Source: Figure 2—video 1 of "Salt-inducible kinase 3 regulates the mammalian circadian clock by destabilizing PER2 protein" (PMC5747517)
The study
The authors compare mice lacking the kinase gene Sik3 with wild-type littermates, examining daily rhythms in behaviour, in brain slices and in cultured cells.

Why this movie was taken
It is the wild-type control (Sik3+/+; Per2Luc/Luc) for slice imaging. A coronal slice (300 µm, adult mouse) containing the suprachiasmatic nucleus (SCN), the brain's master clock, was kept in culture on a membrane. The mice carry PER2 fused to luciferase in place of normal PER2, so grey-level brightness reports PER2-luciferase bioluminescence; there is no other marker. Single panel, 512 by 512 pixels, with no clock, scale bar or labels in the frames supplied. The caption gives 20 min exposure per image over 4 consecutive days; the Methods give 55 min and five days, so the exact timing is unsure. The file has 488 frames, only about 181 of them distinct, so frames are repeated.

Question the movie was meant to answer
How does the PER2-luciferase signal change over time in the slice, and how does its timing compare between cells in different parts of it?

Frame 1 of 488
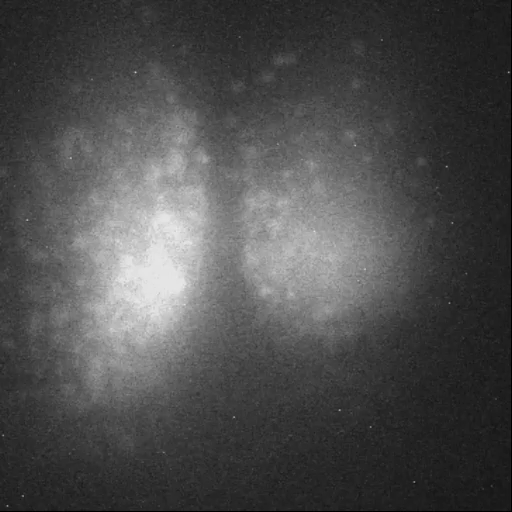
The two suprachiasmatic nuclei (SCN) are both expressing PER2-luciferase, flanking a dim midline strip that is probably the third ventricle. Each nucleus holds roughly ten thousand neurons, plus astrocytes. From other work, CLOCK-BMAL1 drives *Per* and *Cry* transcription in each cell; PER and CRY proteins accumulate, enter the nucleus and repress their own genes, then are phosphorylated and degraded, so the loop takes about a day. Because PER2 carries the luciferase, light output follows PER2 abundance, given enough luciferin. Neuropeptides such as VIP, along with electrical and GABA signalling, couple the cells so that they hold a common period, usually with ordered phase differences between regions. This wild-type slice, cut off from the retina, tests how well that coupling alone keeps the cells in time, as the reference for tissue lacking SIK3.

At this moment PER2 is plainly present in both nuclei, but unevenly. One nucleus glows much more strongly, with a core near the midline so bright that it is probably saturated, while its partner is dimmer and more diffuse. Scattered spots around them are probably single cells or small clusters. The asymmetry could mean different phases, but also unequal cell number, health or depth and focus in the slice. One frame cannot show whether PER2 is rising or falling.

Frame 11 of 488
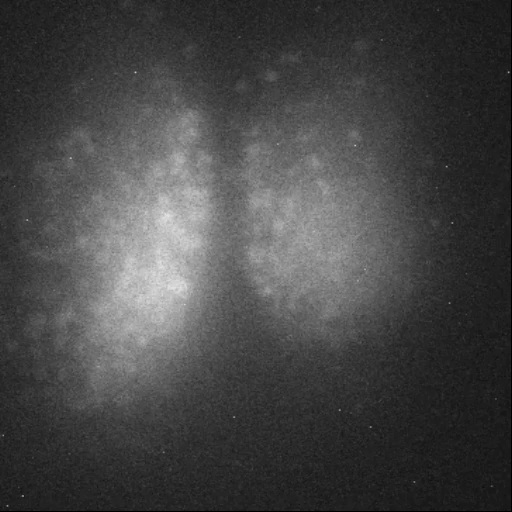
PER2 is now falling in both nuclei, so breakdown is outpacing synthesis. The brighter nucleus shows it most plainly, because its glaring core fades steadily until separate cells stand out, but its partner loses a similar fraction, about a seventh of its signal against about a sixth. Averaging four to five days over the file makes this interval about two hours, though the timing is unsure. From other work, once PER-CRY has shut down *Per2* transcription, existing PER2 is phosphorylated, notably by CK1δ/ε, then ubiquitinated and destroyed by the proteasome. Short-lived *Per2* mRNA means little replaces it, which would suit a gradual loss like this.

The decline is uneven within the brighter nucleus. Cells along its midline edge, especially those at the probable dorsal end, keep almost all of their signal while the core fades, perhaps because they run later in phase. Luciferin loss or a settling transient after slice preparation could contribute, but a purely uniform loss would not easily explain why the dorsal tip holds. Only a later rise will establish a circadian decline.

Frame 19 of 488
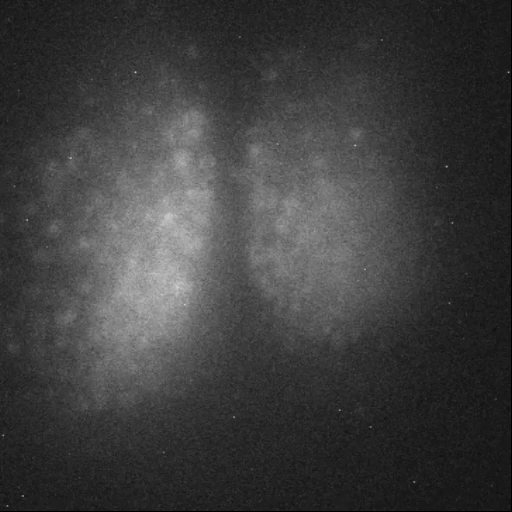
PER2 keeps falling in both nuclei, so degradation still exceeds synthesis after another interval of roughly two hours. The cells of the brighter nucleus's core lose signal steadily, and the partner nucleus again dims by a broadly similar fraction, about a sixth. That shared decline suggests the two sides are in similar phases. Their unequal brightness is then better explained by cell number, health or depth in the slice than by opposite timing.

Individual cells do not all follow the average. Cells at the dorsal midline tip of the brighter nucleus lose less than its core, which supports a later phase there. A few scattered cells along its lateral margin also hold their signal or stand out more, while several spots dorsal to the partner nucleus fade. The lateral cells could be later-running or weakly coupled neurons, though falling glow around them would also make them more distinct. No region has yet turned upward convincingly, so a trough is still to come.

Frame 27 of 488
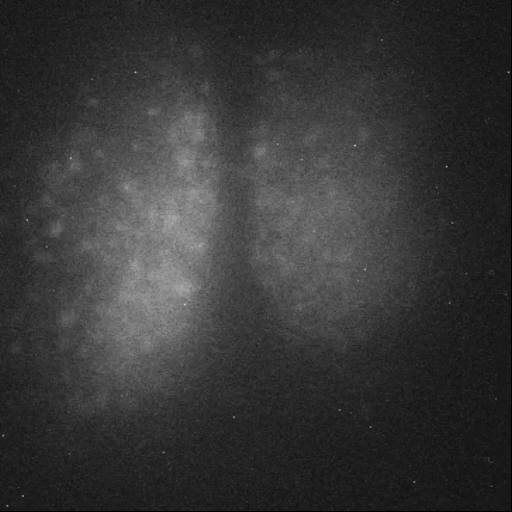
PER2 loss continues in both nuclei, so clearance still outpaces synthesis and the population has not reached its trough. The partner nucleus now loses proportionally at least as much signal as the brighter one, and the cells along its midline edge sink into the general glow. Late phase along the whole midline edge, suggested earlier, therefore looks too broad: mainly the dorsal end holds its signal, including one cell at the partner's dorsomedial corner.

The clearest departures from the average are dorsal and lateral in the brighter nucleus. Several cells there stand out progressively while the core fades, and a few, including one on the lateral margin, seem to hold or slightly gain signal. If real, their PER2 synthesis is still matching or exceeding degradation, which would put them hours later than the core. Falling haze or a small focus shift could also sharpen them, so their own later peaks and declines are the test.

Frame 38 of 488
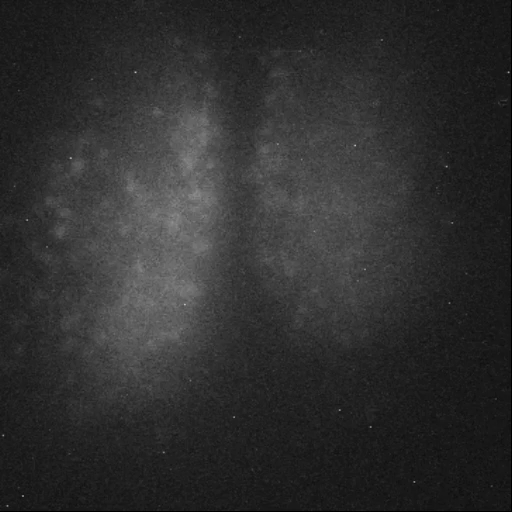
PER2 clearance continues to outpace synthesis in both nuclei, so the population is still on its falling phase, roughly eight hours into the movie by the averaged timing. That fits a circadian decline, which from other work lasts about half a cycle, but a slow loss of luciferin is not yet excluded.

The ventral core of the brighter nucleus again loses the most light, so its dorsomedial tip, once much dimmer, now glows about as strongly. This strengthens the case that the dorsomedial cells run later. The partner's dorsomedial cell, however, fades into its surroundings, so my earlier reading of it as holding its signal does not last.

The lateral cells now diverge. One dorsolateral cell and its near neighbours stay distinct, while the bright cell on the lateral margin dims slightly and spots farther dorsal fade. These cells therefore probably span several phases rather than forming one late group. No region is clearly rising.

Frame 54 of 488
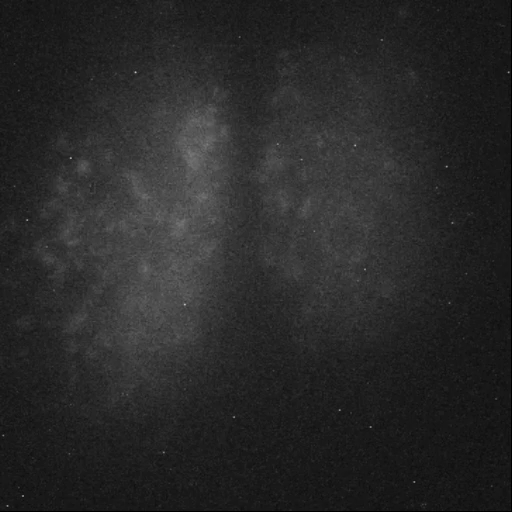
PER2 loss continues in both nuclei, so most cells are still in the low-synthesis part of the cycle. By the averaged timing, about 11 to 13 hours have passed. A circadian fall should bottom out soon, whereas luciferin exhaustion would let the signal keep sinking.

The ventral core of the brighter nucleus again loses the most, and it has flattened into a diffuse glow. The dorsomedial tip dims only slightly, so it is now the brightest region, reversing the starting order. That favours a real phase difference, with the tip probably later, although slower PER2 turnover there could look similar.

The dorsolateral cell still stands out while the lateral-margin cell merges into fainter neighbours, supporting mixed lateral phases. In the partner, two cells near the midline gradually become distinct against the falling background. They may be late or starting to rise, but fading haze or slight tissue movement could also expose them.

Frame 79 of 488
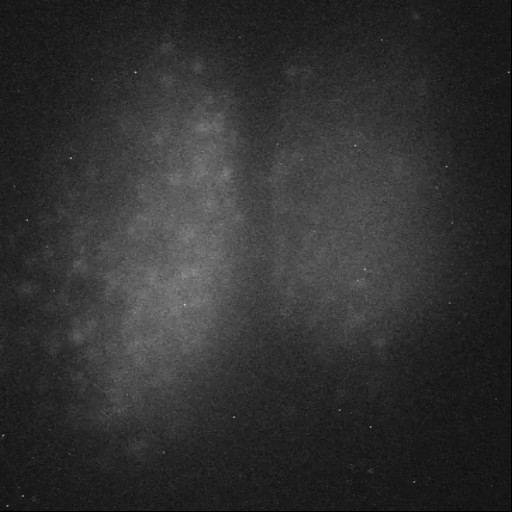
PER2 has passed its trough and is building up again in both nuclei, roughly 16 to 19 hours into the movie by the averaged timing. After a flat low stretch, the ventral and central parts of the brighter nucleus regain a broad glow, and the partner brightens more faintly at about the same time. Running out of luciferin therefore cannot explain the earlier fall; a circadian decline fits far better. Underneath, PER-CRY repression has probably lifted enough for CLOCK-BMAL1 to drive *Per2* again, so synthesis now exceeds degradation.

The dorsomedial tip loses its compact bright patch as the core recovers, which strengthens the case that its cells run later. The dorsolateral cell finally fades too, as a late cell should. The partner's two midline cells also disappear into the rising glow, so they were probably late rather than starting to rise. Meanwhile a ventrolateral cluster and several dorsal cells become distinct, though slight tissue movement may contribute. A second peak is still needed to measure the period.

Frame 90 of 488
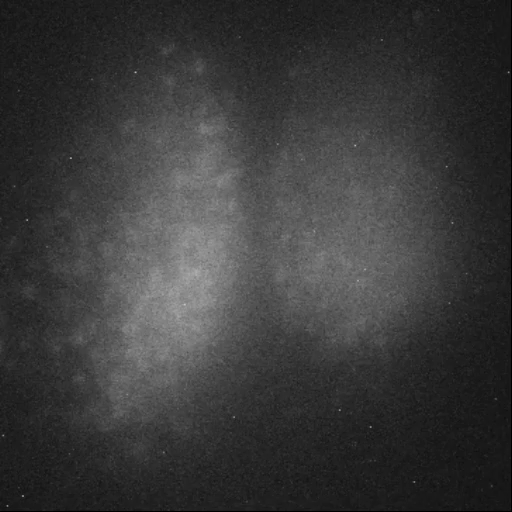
PER2 accumulation is now well under way in both nuclei, at roughly 18 to 22 hours by the averaged timing. The ventral-central core of the brighter nucleus gains the most light, and its partner brightens alongside by at least as large a fraction. Synthesis therefore still exceeds degradation on both sides, probably because CLOCK-BMAL1 is driving *Per2* before enough PER-CRY has built up to repress it. Their near-parallel rise supports similar phases despite unequal brightness.

The dorsomedial tip gains proportionally only about a third as much as the core, consistent with its later phase. Many SCN recordings instead report dorsal cells leading (PMC11918361), and this slice's orientation is unmarked, so "dorsal" remains provisional.

The ventrolateral cluster and the spots dorsal to the partner stand out less while the main nuclei rise. Their total glow does not clearly fall, and rises at some, because haze and neighbouring cells brighten around them; what shrinks is their excess over those surroundings. These cells are therefore probably losing PER2 of their own, or failing to rise with the population, though a focus shift or brightening neighbours could contribute. No peak has been reached yet.

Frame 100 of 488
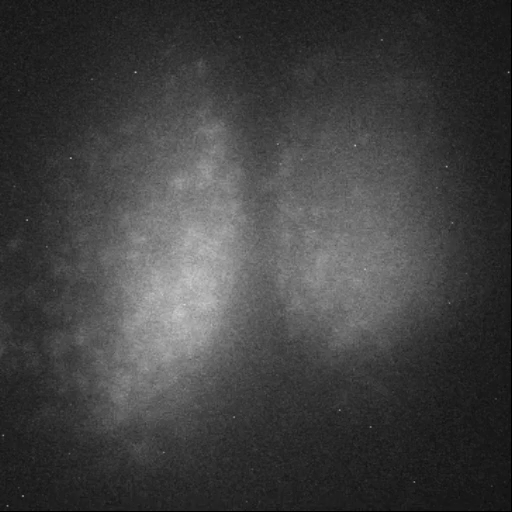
PER2 is still accumulating in both nuclei, roughly 20 to 25 hours in by the averaged timing, so synthesis continues to outpace degradation. The brighter nucleus's ventral-central core strengthens steadily without levelling off, and its partner gains more modestly in parallel, with no obvious lag between sides. PER-CRY repression has probably not yet caught up with *Per2* transcription.

The dorsomedial cells of the brighter nucleus now join more clearly: a patchy strip along its midline edge brightens and stands out from its surroundings, after lagging behind the core earlier. That delayed rise is what a later-phased group should show, though its peak must still follow the core's.

Meanwhile the most dorsal spots, and several lateral and ventrolateral ones, fade while the main mass rises. Loss at several sites makes local focus shift a weaker explanation and favours cells well out of phase with the core. The core has not regained its opening brightness, so neither peak nor period can be read yet.

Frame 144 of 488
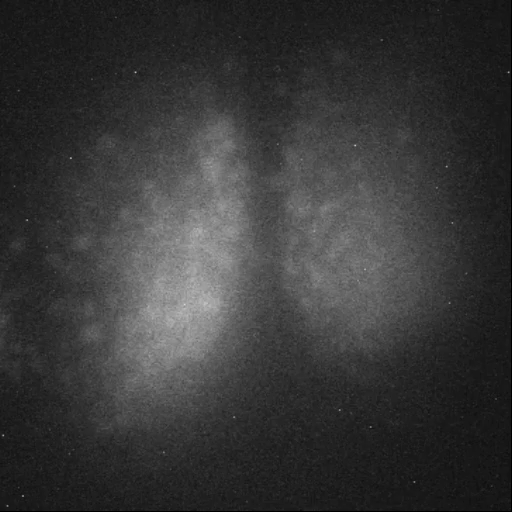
PER2 has passed its second peak in both nuclei. Over roughly 9 to 11 hours by the averaged timing, the core and its partner finish rising, crest together and then decline, so clearance again exceeds synthesis. Rise followed by fall supports a self-sustained feedback loop: accumulated PER-CRY has probably shut down *Per2* transcription again. The core was already falling soon after the start, so peak-to-peak time is at least about 22 to 29 hours, compatible with a circadian period but too loose to measure it.

The core's ventral tail and centre lose the most, while the dorsomedial tip keeps much of its glow, repeating the first cycle's order. That recurrence makes a stable phase difference more likely than a passing slice artefact.

Cells along the partner's midline edge and several lateral cells become distinct again as the haze falls, as expected of late cells. A pair dorsal to the partner brightens near the core's crest, then fades, so not all dorsal cells oppose it.

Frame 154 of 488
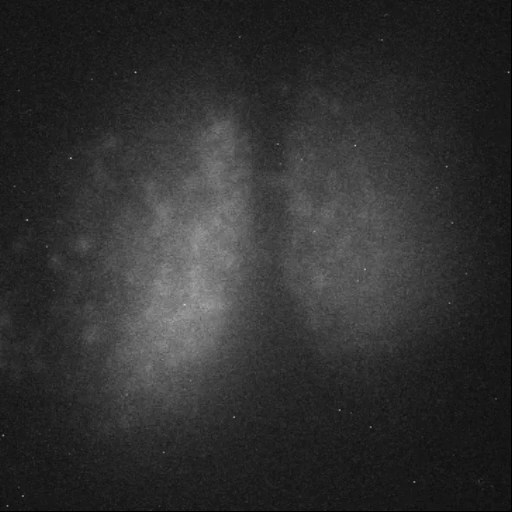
PER2 keeps falling in both nuclei over another two hours or so, roughly 30 to 38 hours in by the averaged timing, so degradation still exceeds synthesis. The ventral core of the brighter nucleus fades gradually and its partner dims alongside it, without an abrupt step. The two sides therefore still appear to share similar phases in this second cycle, probably because *Per2* remains repressed while existing PER2 is cleared.

The dorsomedial tip and midline strip of the brighter nucleus now dim too, though apparently less than the core. This still fits a later phase, but the regional difference is small over this interval and adds little to the earlier evidence.

Single cells again diverge: two lateral cells hold their signal and stand out as a pair, while the most lateral one nearby fades. Neighbouring lateral cells therefore probably differ in phase, although falling haze helps reveal the pair. The partner's midline cells remain visible but weaken, so they are no longer resisting the decline.

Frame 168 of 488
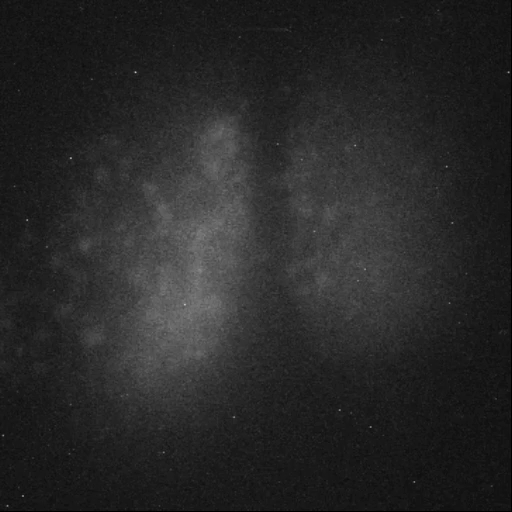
PER2 clearance still outpaces synthesis in both nuclei, roughly 33 to 41 hours in by the averaged timing. The core of the brighter nucleus fades gradually, its ventral tail retreating most, and the partner dims alongside. PER-CRY repression therefore probably still limits *Per2* replacement, with no upturn yet.

The dorsomedial tip loses much less and again becomes a compact patch, nearly matching the core. The first decline reached a similar balance about 26 to 32 hours earlier, so the regional order is being repeated. This favours a stable, later phase at the tip, although slower PER2 turnover there would also recur.

Two neighbouring dorsolateral cells become distinct again, probably late cells exposed by falling haze. The lateral pair I described as holding now splits: the outer one fades while the inner persists. A ventrolateral spot also holds its signal against the decline. Adjacent lateral cells thus still appear to differ in phase, perhaps because they are weakly coupled to the core.

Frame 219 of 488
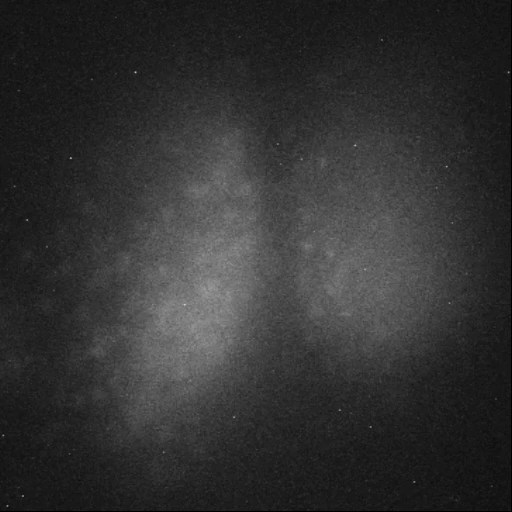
PER2 passes its second trough and builds up again in both nuclei, reaching roughly 43 to 54 hours by the averaged timing. The core and its partner keep dimming at first, stay low around mid-interval, then brighten together, so synthesis again exceeds degradation. PER-CRY repression has probably lifted, letting CLOCK-BMAL1 drive *Per2* once more. The troughs lie very roughly 21 to 34 hours apart, compatible with a circadian period. This second recovery makes a damped, one-off rebound less likely and favours a sustained oscillation.

The dorsomedial tip's compact patch fades while the core recovers most strongly, as in the first cycle, which supports a stable later phase there. The dorsolateral pair also fades. The ventrolateral spot persists through the trough, then weakens as the core rises, so it probably runs later still.

The partner brightens proportionally at least as much as the core, and several cells near its midline edge emerge above the rising glow. Falling haze cannot explain that, so they are probably gaining PER2, although tissue drift prevents me from matching them to the earlier late cells.

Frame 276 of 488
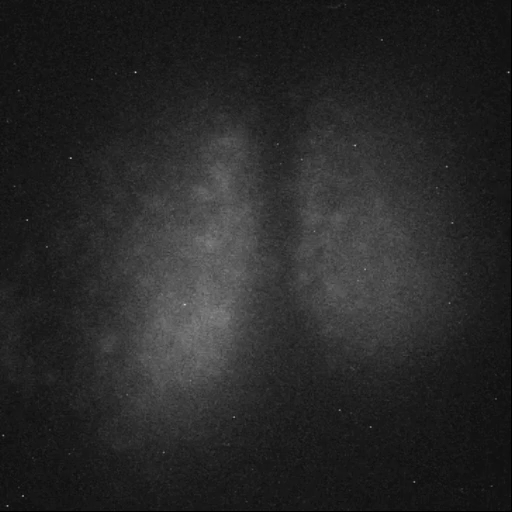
PER2 passes its third peak in both nuclei and is falling again, at roughly 54 to 68 hours by the averaged timing. The core and its partner keep brightening at first, crest together near mid-interval, then dim steadily as clearance overtakes synthesis. Accumulated PER-CRY has probably shut down *Per2* transcription again. This crest follows the previous one by roughly 24 to 30 hours, and a third peak makes a sustained oscillation the best reading. The core stays well below its opening brightness. Lower luciferin, failing cells or weaker synchrony could each explain that.

The ventral tail and core again lose a larger share than the dorsomedial tip, which keeps a patchy glow now close to the core's. A third repeat supports a stable later phase. The partner's midline-edge cells do not share one phase: one stands highest above its surroundings slightly before the crest, another with it, and a more ventral one only about four to five hours later. Some partner midline cells therefore probably run late, as the brighter nucleus's dorsomedial cells do, while their neighbours do not. A far-lateral cluster glows near the core's crest, then dims, so lateral cells again do not all oppose the core.

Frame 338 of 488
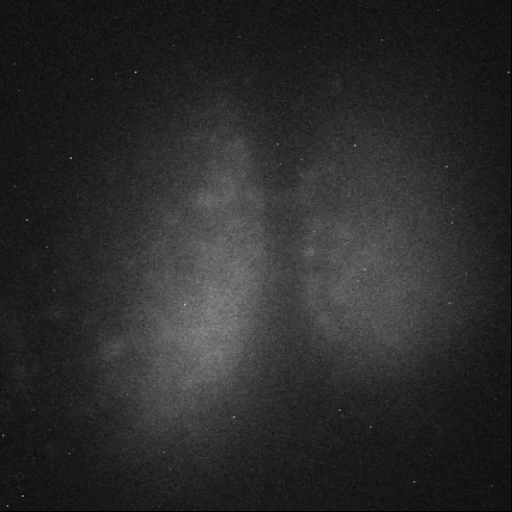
PER2 passes its third trough and is building up again in both nuclei, at roughly 66 to 83 hours by the averaged timing. The core and its partner dim through about the first half, stay low briefly, then brighten nearly in parallel, as expected if PER-CRY repression lifts and *Per2* synthesis again outruns degradation. The partner turns upward about an hour before the core, a lead small enough to leave the two sides close in phase. This trough follows the last by roughly 24 to 30 hours, much like the earlier spacing, so the cycle is recurring regularly. The partner's strong recovery also shows that many of its cells still oscillate together.

The dorsomedial tip again matches the core at the trough, then is overtaken as the core rises faster: a third recovery showing the later-phase pattern. Its shallower swing adds to this effect, because a region that falls less also looks as if it falls later. The ventrolateral spot becomes distinct while the core falls and stands out at the trough, then weakens. This second such appearance supports a phase nearly opposite the core, though falling haze helps reveal it. One cell on the partner's midline edge brightens late, rising with the population.

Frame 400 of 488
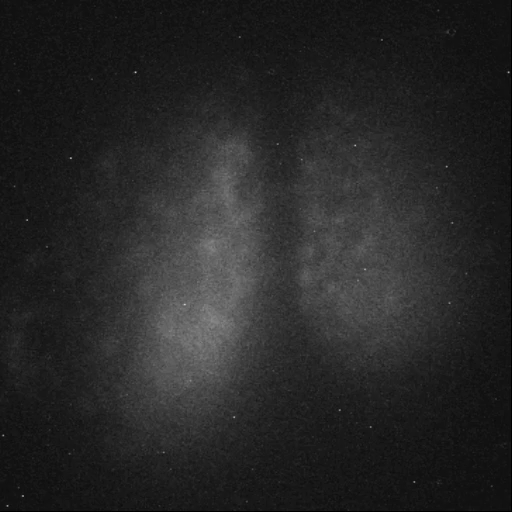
PER2 passes its fourth peak in both nuclei and is falling again, at roughly 79 to 98 hours by the averaged timing. The core and its partner keep brightening, crest around mid-interval, then dim as clearance overtakes synthesis, probably because accumulated PER-CRY has again repressed *Per2*. The partner crests about one and a half hours before the core, so the two sides remain close but not exactly in step. This crest follows the last by roughly 25 to 32 hours, so the isolated slice still cycles, although its peaks stay below the opening brightness.

The dorsomedial strip of the brighter nucleus sharpens as the core crests and stays conspicuous while the core fades, so the later phase recurs. One cell in the central part of that nucleus emerges near the crest and holds its signal as its neighbours dim, so it probably also runs late.

The ventrolateral spot weakens as the core rises, as in earlier cycles, while the far-lateral cluster again glows near the crest, then fades. The partner's midline-edge cells again divide: some rise and weaken with the population, whereas one toward the ventral end is most distinct several hours after the partner's crest and probably runs late.

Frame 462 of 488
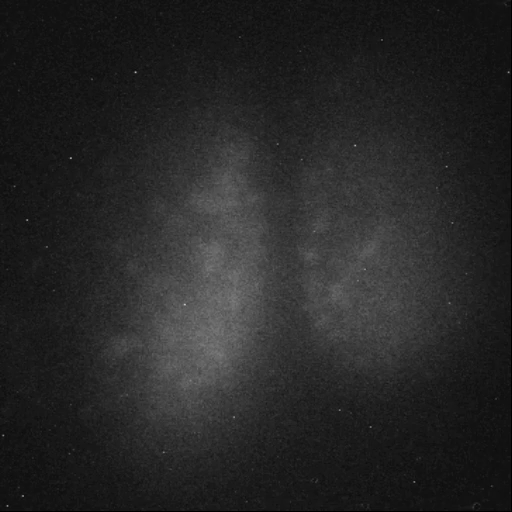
PER2 passes its fourth trough in both nuclei and is accumulating again, at roughly 91 to 114 hours by the averaged timing. The core and partner dim through the first half, stay low, then brighten, the partner again about an hour ahead. *Per2* synthesis therefore again outpaces clearance, probably because PER-CRY repression has lifted. This trough follows the last by roughly 25 to 32 hours, so the isolated slice still sustains a regular rhythm.

The dorsomedial tip again nearly matches the core during the fall, then loses definition as the core recovers, repeating its later phase. The ventrolateral spot emerges around the trough and has not yet clearly weakened, while the far-lateral cluster disappears, so these lateral groups still differ in phase.

Several partner cells near the midline become distinct around the trough. One toward the ventral end stands out most at the start and keeps sinking into its surroundings after the partner has turned upward, as a cell several hours late would; others persist. The central cell in the brighter nucleus loses about half its contrast by the trough and then only begins to recover, so it cycles with the tissue rather than glowing steadily, and its slow recovery is compatible with a late phase.

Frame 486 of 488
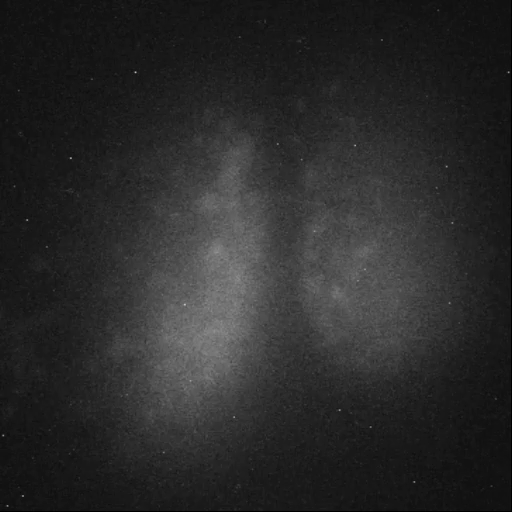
PER2 is still accumulating in both nuclei as the movie ends, at roughly 96 to 120 hours by the averaged timing. The core and its partner brighten gently in parallel with no clear crest, so *Per2* synthesis probably still exceeds clearance and a fifth peak remains unrecorded. The isolated wild-type slice thus keeps cycling after four troughs, consistent with coupling within the tissue.

The dorsomedial strip of the brighter nucleus regains definition late in the interval, after the core's rise began, again fitting a later phase. The ventrolateral spot weakens, whereas a pair dorsal to the partner and the far-lateral cluster faintly emerge, repeating their earlier rise with the core.

One partner cell on the midline edge fades into its rising surroundings, but a deeper neighbour stays distinct. The central cell in the brighter nucleus now brightens by about a third, more than the core around it, after weakening through the trough. It is therefore strongly rhythmic, and a recovery that steepens only after the core's rise is under way fits a moderately late phase.

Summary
The SCN in this slice keeps a PER2 rhythm going without retinal input. In other work, CLOCK-BMAL1 drives *Per* and *Cry*, PER-CRY represses them, and PER2 is degraded until repression lifts, while VIP, GABA and electrical signals couple the cells. This movie shows only the PER2 output of that loop.

PER2 fell from frame 1 to a trough near frame 58, then crested near frames 119, 240 and 370, with troughs near 188, 308 and 437, and was rising again at frame 486. Cycles average about 126 frames, or 47 distinct images. Four days across the file makes that about 25 hours; five days makes it 31, too long for a wild-type clock, so the four-day caption fits better. An image every 55 minutes would give 43 hours, and every 20 minutes without gaps 16, so the interval was probably near half an hour. This uses the expected period to choose the timing, so it does not measure the period independently. Recovery after each trough excludes luciferin exhaustion as the cause of the falls.

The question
The movie answers this partly. The first half is clear: PER2-luciferase rises and falls repeatedly in both nuclei, which stay close in phase (frames 1, 79, 144, 219, 276, 338, 400, 462). The dimmer partner comes to lead slightly, by about an hour from the second trough on, though not at every crest.

Timing between cells is only partly resolved. Most cells follow the population. The dorsomedial tip of the brighter nucleus repeatedly outlasts the core's fall and lags its rise (frames 38–100, 144–168, 276–338). Its total glow trails the core by an hour or so at most, but after subtracting surrounding haze the lag is about two to five hours. Its swing is also much shallower, which exaggerates the impression of a late fall. Some lateral cells depart further, some nearly opposite the core. Out-of-focus glow, tissue drift mostly in the first third, and uncertain timing limit the precision of these lags. In the paper's companion Sik3-/- slice, each nucleus's total signal swings by only about a tenth or less around a steady decline, against a more than threefold first fall here. This movie alone cannot show what SIK3 contributes.

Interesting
1. The dorsomedial tip lags in the brighter nucleus. Its partner shows only a patchy counterpart: some midline-edge cells crest hours late (near frames 265 and 390), but their neighbours do not. Other SCN slices usually show dorsal cells leading (PMC11918361). Unequal coupling, an oblique cut sampling different subregions, or slower PER2 turnover could explain this. I am fairly confident of the lag's direction, less of its size. Phase maps from several slices, stained afterwards for VIP and AVP, would test it.

2. A ventrolateral spot stands out near troughs and weakens as the core rises, while a far-lateral cluster crests with the core. Cells outside the main nucleus may be weakly coupled, or belong to different populations. Confidence is high for the far-lateral cluster, which repeats at three crests, and low to moderate for the ventrolateral spot, whose pattern is irregular. Single-cell tracking with cell-type labels and VIP-receptor blockade could help.

3. The rhythm loses amplitude because its crests sink while its troughs stay nearly level. The partner's crests fall by more than 40 per cent with troughs unchanged; the core's opening value is clipped. Luciferin decline alone should lower the troughs too, so growing desynchrony or weaker rhythms within cells is more likely, with cell loss or focus drift possible. The loss is clear; its cause is not. Single-cell amplitudes and phase spread, fresh luciferin, viability staining and refocusing would separate these.

